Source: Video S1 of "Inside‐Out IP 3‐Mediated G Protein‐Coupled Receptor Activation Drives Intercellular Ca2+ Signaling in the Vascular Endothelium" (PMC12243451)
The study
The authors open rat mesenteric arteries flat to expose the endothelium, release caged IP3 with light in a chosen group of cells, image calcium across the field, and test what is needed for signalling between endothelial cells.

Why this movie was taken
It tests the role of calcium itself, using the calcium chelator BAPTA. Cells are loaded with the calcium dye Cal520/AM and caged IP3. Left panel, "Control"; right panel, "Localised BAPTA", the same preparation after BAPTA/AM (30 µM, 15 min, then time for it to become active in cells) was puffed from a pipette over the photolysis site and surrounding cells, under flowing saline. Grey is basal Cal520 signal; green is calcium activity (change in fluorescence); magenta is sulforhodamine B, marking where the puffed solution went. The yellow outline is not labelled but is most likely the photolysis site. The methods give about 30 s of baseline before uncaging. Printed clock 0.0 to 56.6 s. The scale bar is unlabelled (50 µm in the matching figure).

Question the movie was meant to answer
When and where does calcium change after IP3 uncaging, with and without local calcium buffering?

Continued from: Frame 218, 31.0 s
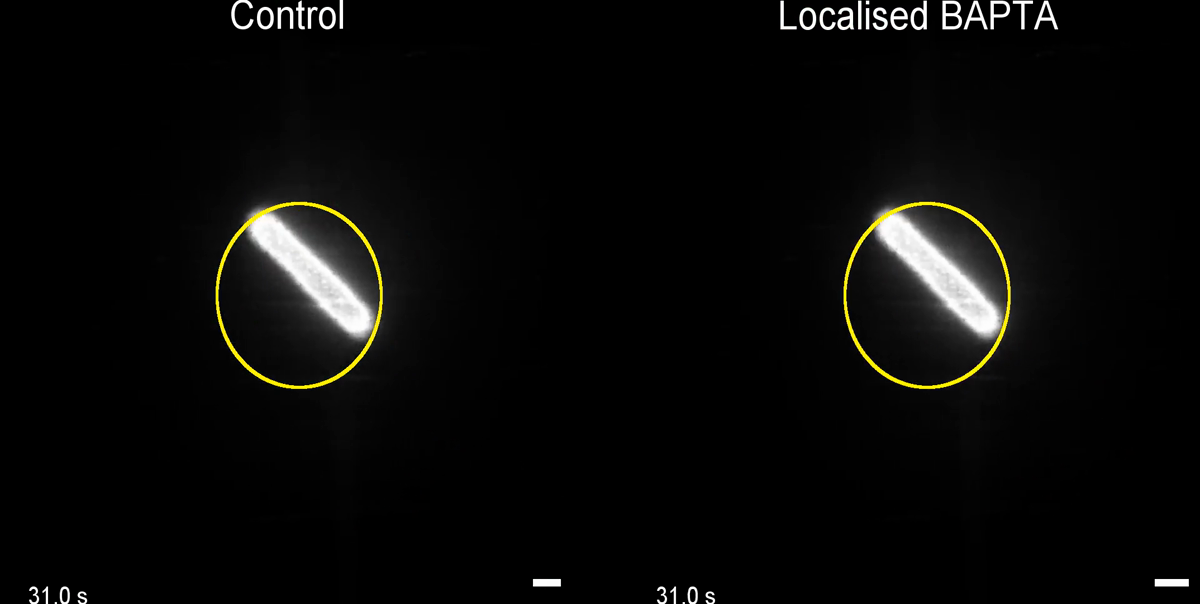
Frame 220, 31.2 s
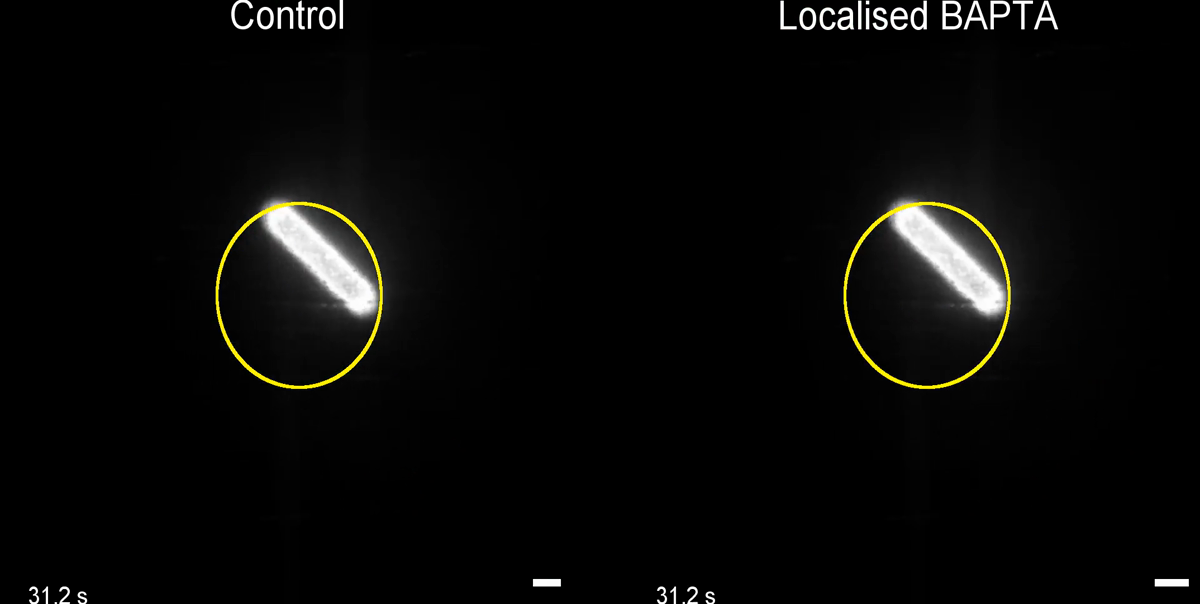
The light is now freeing IP3 in endothelial cells near the far edge of the outlined patch. Between 31.0 and 31.2 s the lit band moves on at a steady pace and shortens with the outline, leaving only about an eighth of the patch unlit, so the scan should still finish near 31.5 s.

Cells on the first-lit side have held free IP3 for about 1.2 s. Estimates of IP3 diffusion in other cells suggest travel of roughly 10 to 30 µm in that time, less where gap junctions slow it. Directly spreading IP3 has therefore probably reached only adjacent cells, and calcium rises much farther out soon after the light ends would suggest regeneration or another messenger.

A faint streak beside the band appears at the same place in both panels, so it is probably scattered light rather than calcium. Cal520 remains unreadable, and the effect of BAPTA is still untested.

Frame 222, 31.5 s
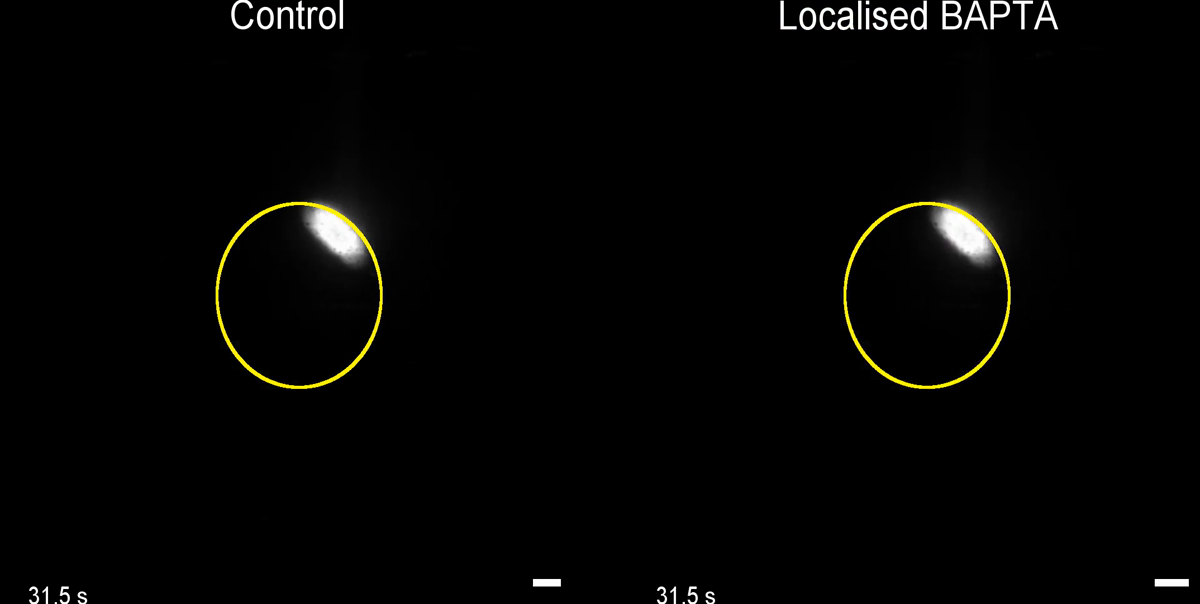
The last endothelial cells in the outlined patch are now receiving IP3. The lit area shortens slightly by 31.3 s, then contracts to a small oval against the far border by 31.5 s, so the sweep has covered essentially the whole patch in about 1.5 s, in both panels. The faint streak is nearly gone in both as the light moves away, supporting scatter rather than calcium.

The patch now acts as a single IP3 source, with its first-lit cells about 1.5 s ahead. In the control, their IP3 receptors have probably already opened, but no calcium response is readable yet.

BAPTA competes with Cal520 for released calcium, so a weak signal in puffed cells would show that free calcium was held down, not that their stores failed to release. The stronger test of communication will be cells beyond the patch, especially those outside the plume, where IP3 arriving from buffered cells could still open receptors.

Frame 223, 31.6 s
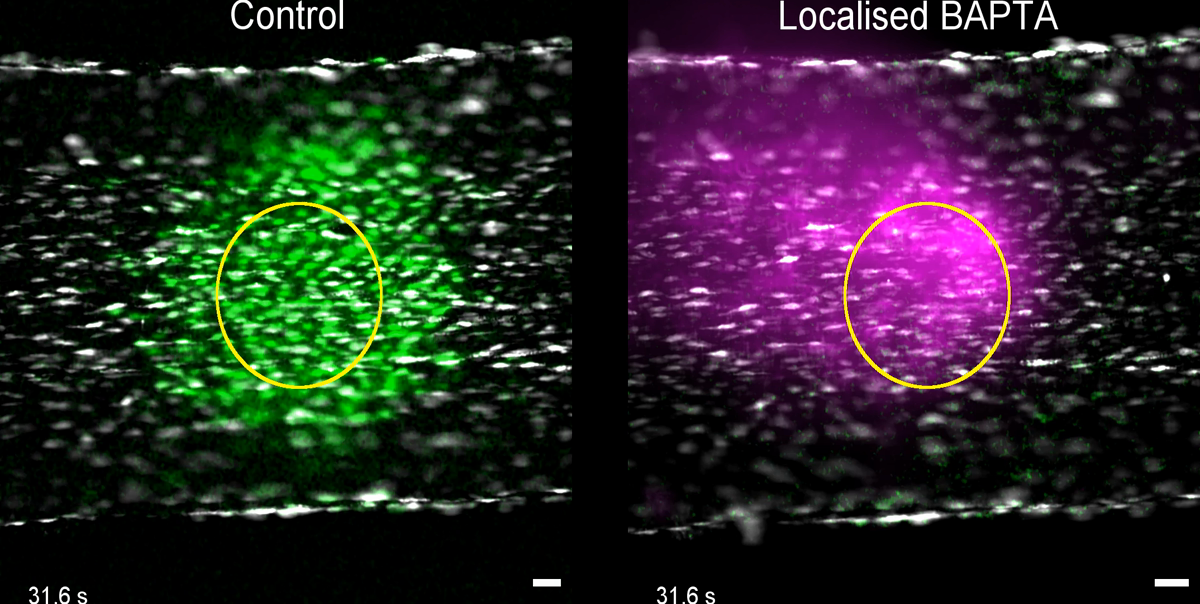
The control endothelium has released calcium across the whole IP3-loaded patch and well beyond it. In the first readable view after the light, nearly all cells in the outline carry Cal520 activity, as do most neighbours for some 65 to 90 µm, with weaker signal to about 150 µm, if the bar is 50 µm. The rise began during the flash, so its order cannot be recovered.

That reach exceeds my IP3 diffusion estimate, so bordering cells probably regenerated the signal, perhaps with calcium sensitising IP3 receptors or activating phospholipase C. In opened arteries of the same kind, caged IP3 likewise starts waves that recruit cells outside the light (PMC9328419). Scattered light could have freed some IP3 there too, but scatter alone fits poorly: on the BAPTA side, cells just past the plume had the same light yet show no comparable rise.

In the puffed patch the activity signal is only about 2 to 7% of the control's. What there is lies mainly in its lower part, where the plume is thinner, above a faint field-wide speckle that follows the light. This is the first good evidence that BAPTA is buffering calcium, assuming caged IP3 loading persisted and both panels are displayed alike. Later spread must still be checked.

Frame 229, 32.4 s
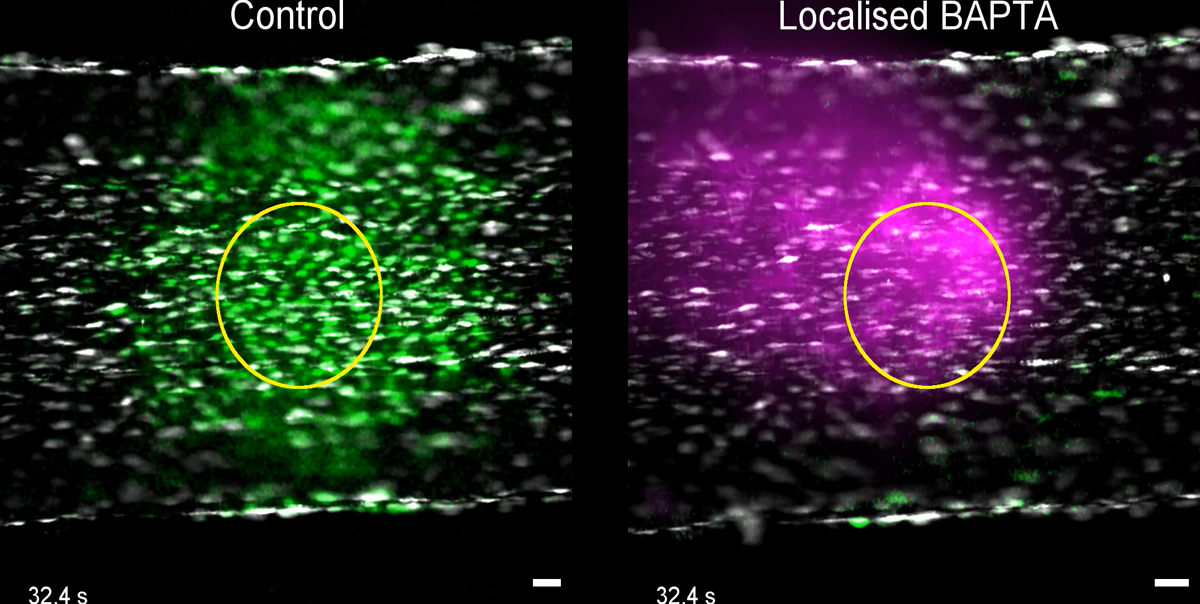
The calcium rise in the control is still travelling outward, passing from cell to cell toward both vessel edges and along the vessel. Between 31.6 and 32.4 s the active area gains roughly 35 to 80 µm, depending on the side (if the bar is 50 µm), and cells at the lower edge join from about 31.9 s. Spread after the light has ended cannot be scatter alone. At very roughly 40 to 95 µm/s, it is too fast for IP3 simply diffusing from the patch, favouring regeneration or a fast released messenger, although the diffuse front makes the speed uncertain. In the study's Video S3, a Gq/11 inhibitor confines the response to the patch and a narrow border, so relay probably needs Gq-coupled receptors making new IP3.

Cells just above the outline, brightest at 31.6 s, are already dimming, and the patch is slightly weaker, probably as pumps clear calcium.

On the BAPTA side, no front leaves the patch and its weak lower signal shrinks further. A couple of cells in its upper part, under dense sulforhodamine, begin to brighten, so BAPTA is not suppressing every puffed cell. A few unpuffed cells also brighten, including one at the lower edge from about 32.0 s.

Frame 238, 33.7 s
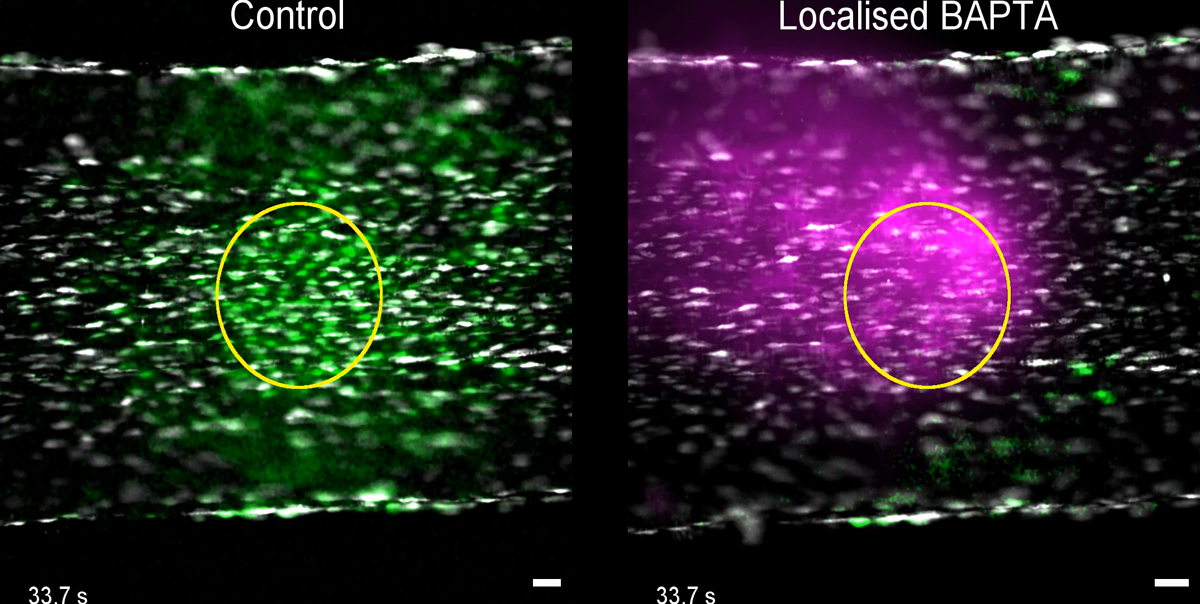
The control response has turned from spreading to recovery over most of the field, while stored calcium is still being released at its far margin. Between 32.4 and 33.7 s, cells near the outline dim first, while those roughly 150 to 200 µm from the patch (if the bar is 50 µm) are still brightening. That order fits a relayed signal that is weakening as it travels. The patch also fades, but holds its calcium better than its surroundings, probably because directly uncaged IP3 keeps its receptors open while pumps clear calcium faster in cells that received less messenger.

On the BAPTA side, most puffed cells show little activity, but the small cluster in the upper patch brightens steadily from about 32.5 s, despite lying under some of the densest sulforhodamine. Dye therefore marks where solution went, not how well each cell is buffered. Outside the plume, cells below it, along the vessel beside it and toward the upper edge begin to rise from about 33 s, 1 to 2 s after the control's wave had reached such distances. No connected front links them to the patch, yet their near-simultaneous start after the light suggests a delayed, weakened response, though spontaneous firing is not excluded.

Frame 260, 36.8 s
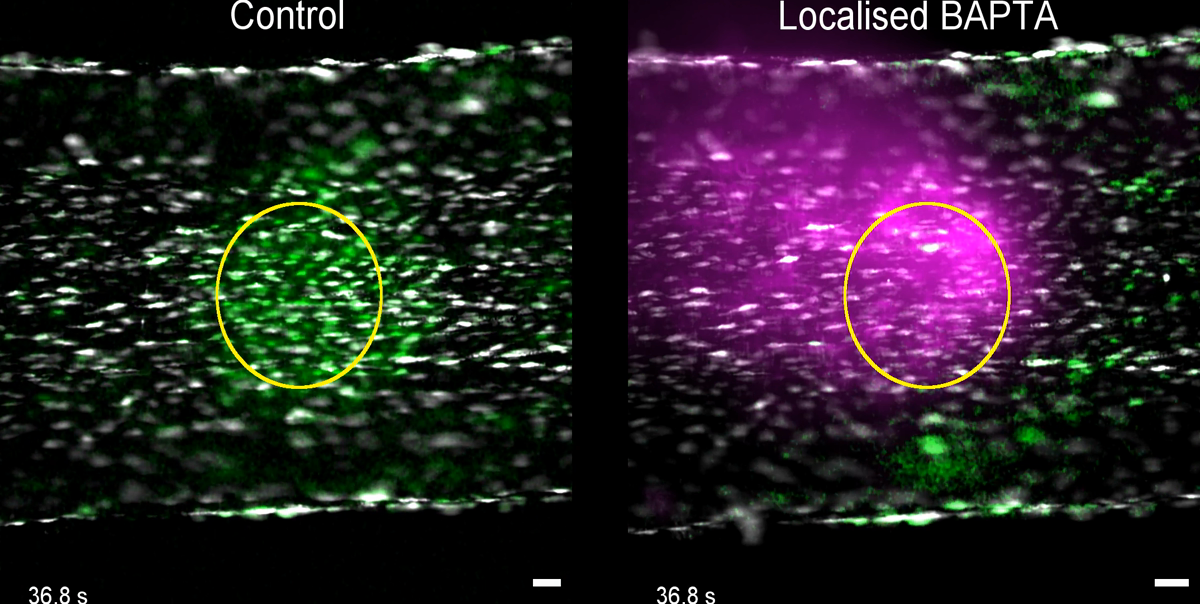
The control endothelium is recovering in its outer field, while the IP3-loaded patch stays active and recruits a few more bordering cells. From 33.7 to 36.8 s, distant cells lose most of their calcium signal and the patch about a quarter of its signal, supporting prolonged IP3 action there. Just above the outline, cells brighten by about 35.2 s, and one farther out follows from about 36.2 s; another brightens beside the lower outline near 36.8 s. This later, local advance is slower than the first spread, so IP3 or calcium crossing gap junctions is plausible, though delayed independent release could look similar.

On the BAPTA side, unpuffed cells now respond together. The group between plume and lower edge strengthens from 34.7 s to about half the peak of the matching control region, 3 to 4 s late, while cells toward the upper edge and along the vessel also rise. About a sixth of the half-field beyond the plume's main body is active, against about 1% before uncaging, so this is more than spontaneous firing. Messenger escaping the patch, or a little IP3 freed by scattered light, could drive it. In the plume, the upper cluster becomes bright, while most other puffed cells stay quiet.

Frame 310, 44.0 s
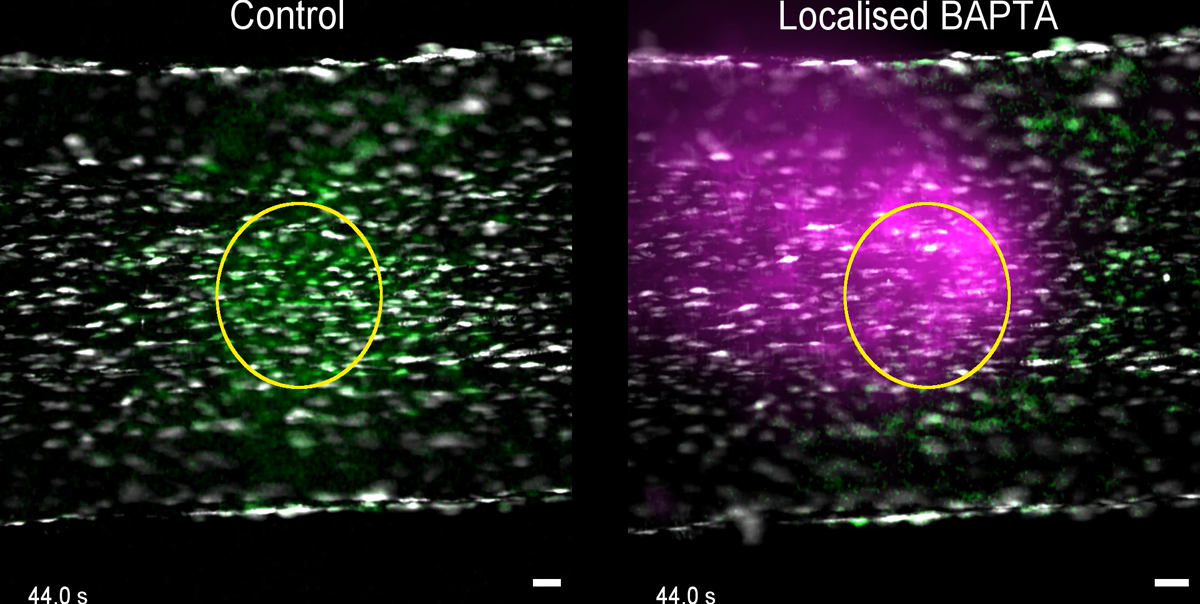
The control patch is recovering slowly, and a second, much weaker calcium rise passes outward through its surroundings. The patch dims modestly from 36.8 to 44.0 s. Outside it, cells had fallen to a low by about 37 to 39 s; those nearest then rise around 40 to 42 s and those farther out around 42 to 45 s, on every side, to about a sixth to a third of the first wave. The slower pace, roughly 30 µm/s if the bar is 50 µm, suggests that lingering IP3 in the patch keeps releasing calcium and messenger as stores refill, with weaker relay.

On the BAPTA side, the response beyond the plume peaks about 37 to 41 s, 5 to 8 s after the control's wave. The farthest cells then fade while cells nearer the plume become active, so the active band moves inward, toward the patch. That order is the reverse of a wave leaving the patch. Cells with less BAPTA probably show calcium first, and better buffered ones later, if the messenger lasts. The upper cluster in the patch stays bright, but most puffed cells remain quiet about 12 s after uncaging.

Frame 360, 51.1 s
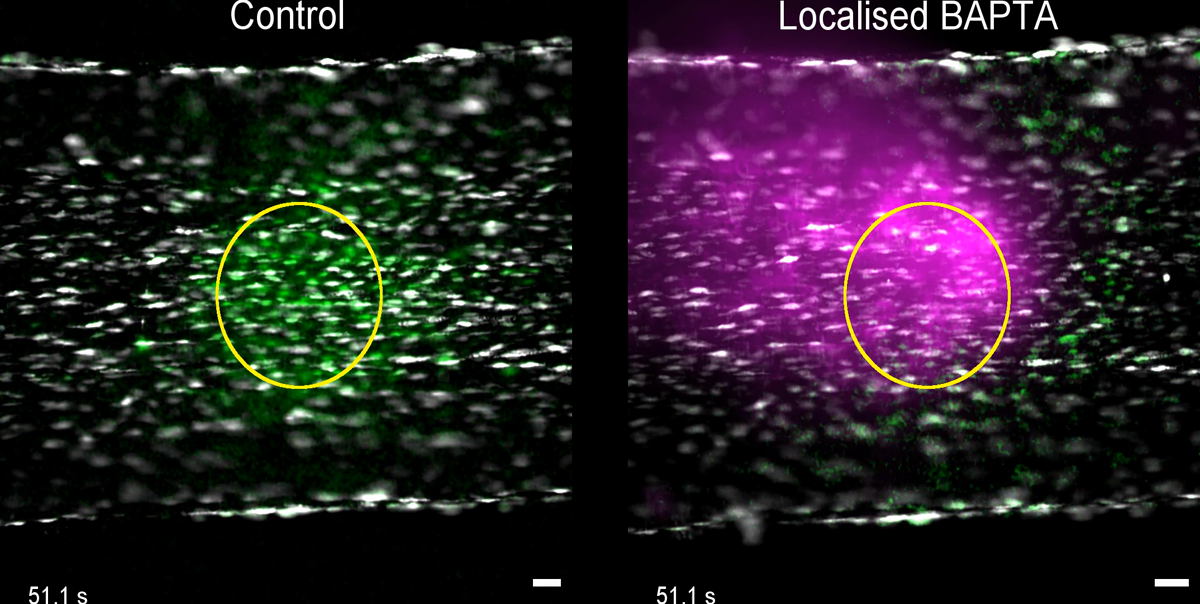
The control endothelium has a sustained response centred on the IP3-loaded patch, and this now strengthens. From 44.0 s the patch is flat to about 47 s, then gains roughly a fifth by 51.1 s. About 20 s after uncaging, lingering IP3 may drive repeated release, or emptied stores may be opening calcium entry channels; the movie cannot separate these. In the surroundings the second rise fades by about 47.5 s, and a weak third one appears around 50 s close to the patch. Pulses near 32, 42 and 50 s suggest a patch that repeatedly recruits its neighbours, with less effect than at first.

On the BAPTA side, activity has settled into a band of cells along the plume's unpuffed border, while those farther out along the vessel and toward the lower edge stay much weaker than at their peak. From about 45 s cells in the lower part of the patch, under thinner sulforhodamine, also begin to rise, roughly doubling their signal by 51.1 s. The band is still moving inward, so gradually failing buffering, or messenger and calcium passing in from active neighbours, is likelier than independent release. The upper cluster stays active; the middle of the patch remains suppressed.

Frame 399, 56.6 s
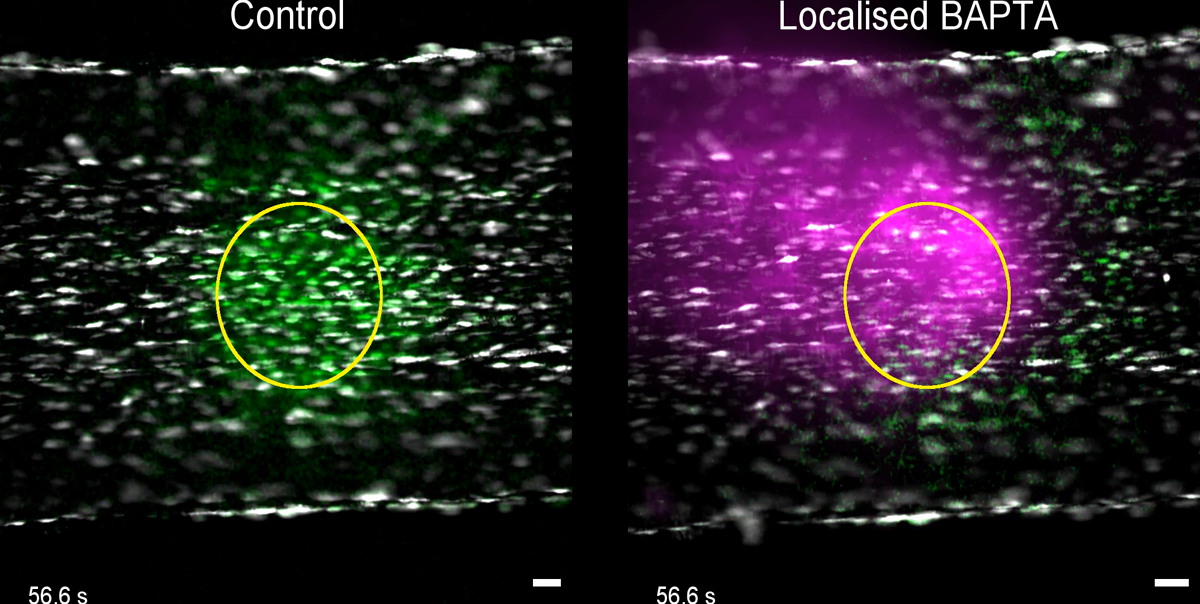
The control endothelium ends the movie with calcium rising again in the IP3-loaded patch, about 25 s after uncaging. From 51.1 to 56.6 s the patch gains nearly a fifth, to about two thirds of its first signal, so release or entry outpaces removal by pumps. Its surroundings signal only weakly: cells toward the upper edge brighten near 53.0 s and soon fade, while others bordering the outline stay active.

On the BAPTA side, calcium activity in the lower part of the patch doubles and moves deeper into the outline, reaching about 40% of the control level there. Sulforhodamine is thinner there, so these cells probably took up less BAPTA and are now escaping suppression. Since about 35 s the active edge below the patch has crept inward at roughly 8 µm/s (if the bar is 50 µm), consistent with buffering that yields from the least to the most loaded cells. The upper cluster is still active, the middle of the patch stays largely suppressed, and the border band persists.

Overall, calcium buffering removed the large early rise and its outward wave, supporting a need for calcium in fast spread, provided IP3 was released equally. It delayed and weakened the response of unpuffed cells but did not abolish it.

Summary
Endothelial cells store calcium in the endoplasmic reticulum and release it when IP3 opens its receptors. For the first 30 s, cells in both panels fire briefly and singly, probably spontaneously. From 30.0 to 31.5 s, light sweeps the outlined patch in both panels and should free IP3 there. By 31.6 s, control cells across the patch and well outside it have raised calcium, and the rise reaches both vessel edges by 32.4 s. Because cells beyond the outline keep joining after the light ends, they must be receiving a signal from other cells, perhaps regenerated on the way. Outer cells mostly recover by 36.8 s, then a much weaker second rise passes outward around 40 to 45 s. The patch falls to just under half its first signal by about 47 s and regains about two thirds by 56.6 s.

After the BAPTA puff, the same light evokes under a tenth of the control signal in the patch and no early outward wave. A small cluster of puffed cells responds from about 32.5 s. Unpuffed cells beside, below and above the plume then rise from about 33 s, peaking at 37 to 41 s. Activity next moves inward, to the plume's border and, from about 45 s, the lower patch.

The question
The movie answers clearly when and where calcium changes. The control rises within 1.6 s of the start of uncaging, spreads far beyond the patch (31.6 to 32.4 s) and persists mainly in the patch. With BAPTA, the early rise is almost absent and the wave is missing at 32.4 s, even in nearby unpuffed cells. What follows is later, weaker and outside the plume first.

It answers partly whether calcium is needed for communication. The result supports a need for calcium in fast spread, but BAPTA also reached bordering cells, so calcium could be needed in the source, the relaying neighbours or both. The late response of unpuffed cells suggests some messenger still gets out, unless scattered light freed IP3 there. Reduced caged IP3, rundown, a puff effect and unequal display scaling are not excluded. Sulforhodamine does not measure BAPTA in each cell. The order of the rise during the flash is hidden.

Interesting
1. The control signal outruns expected IP3 diffusion, at very roughly 40 to 95 µm/s (if the bar is 50 µm), yet fades with distance. In the study's Video S3, a Gq/11 inhibitor leaves the patch response but confines it to the patch and a narrow border, so a released messenger acting on Gq-coupled receptors is likely. Endothelium of such arteries can release acetylcholine (PMC5157078), one candidate. Good confidence in relay, low in the messenger's identity. Test: block muscarinic or purinergic receptors, and reverse the flow.

2. The patch sustains calcium for 25 s and regains about 45% from its low near 47 s, while outer cells show weaker repeat pulses. A late regain also occurs in Video S3, with or without Gq/11 inhibition, so it probably does not depend on relay. Lingering IP3 or store-operated entry could explain it. Confident of the regain. Test: remove extracellular calcium, or block IP3 receptors or store-operated channels, after the wave.

3. On the BAPTA side, activity starts outside the plume and creeps inward, at roughly 8 µm/s below the patch. Graded buffering that yields first where BAPTA is least, or calcium and messenger entering from active neighbours, could explain this. Confident of the pattern, less of the cause. Test: repeat without uncaging and with a dye-only puff, and map timing against measured BAPTA loading.

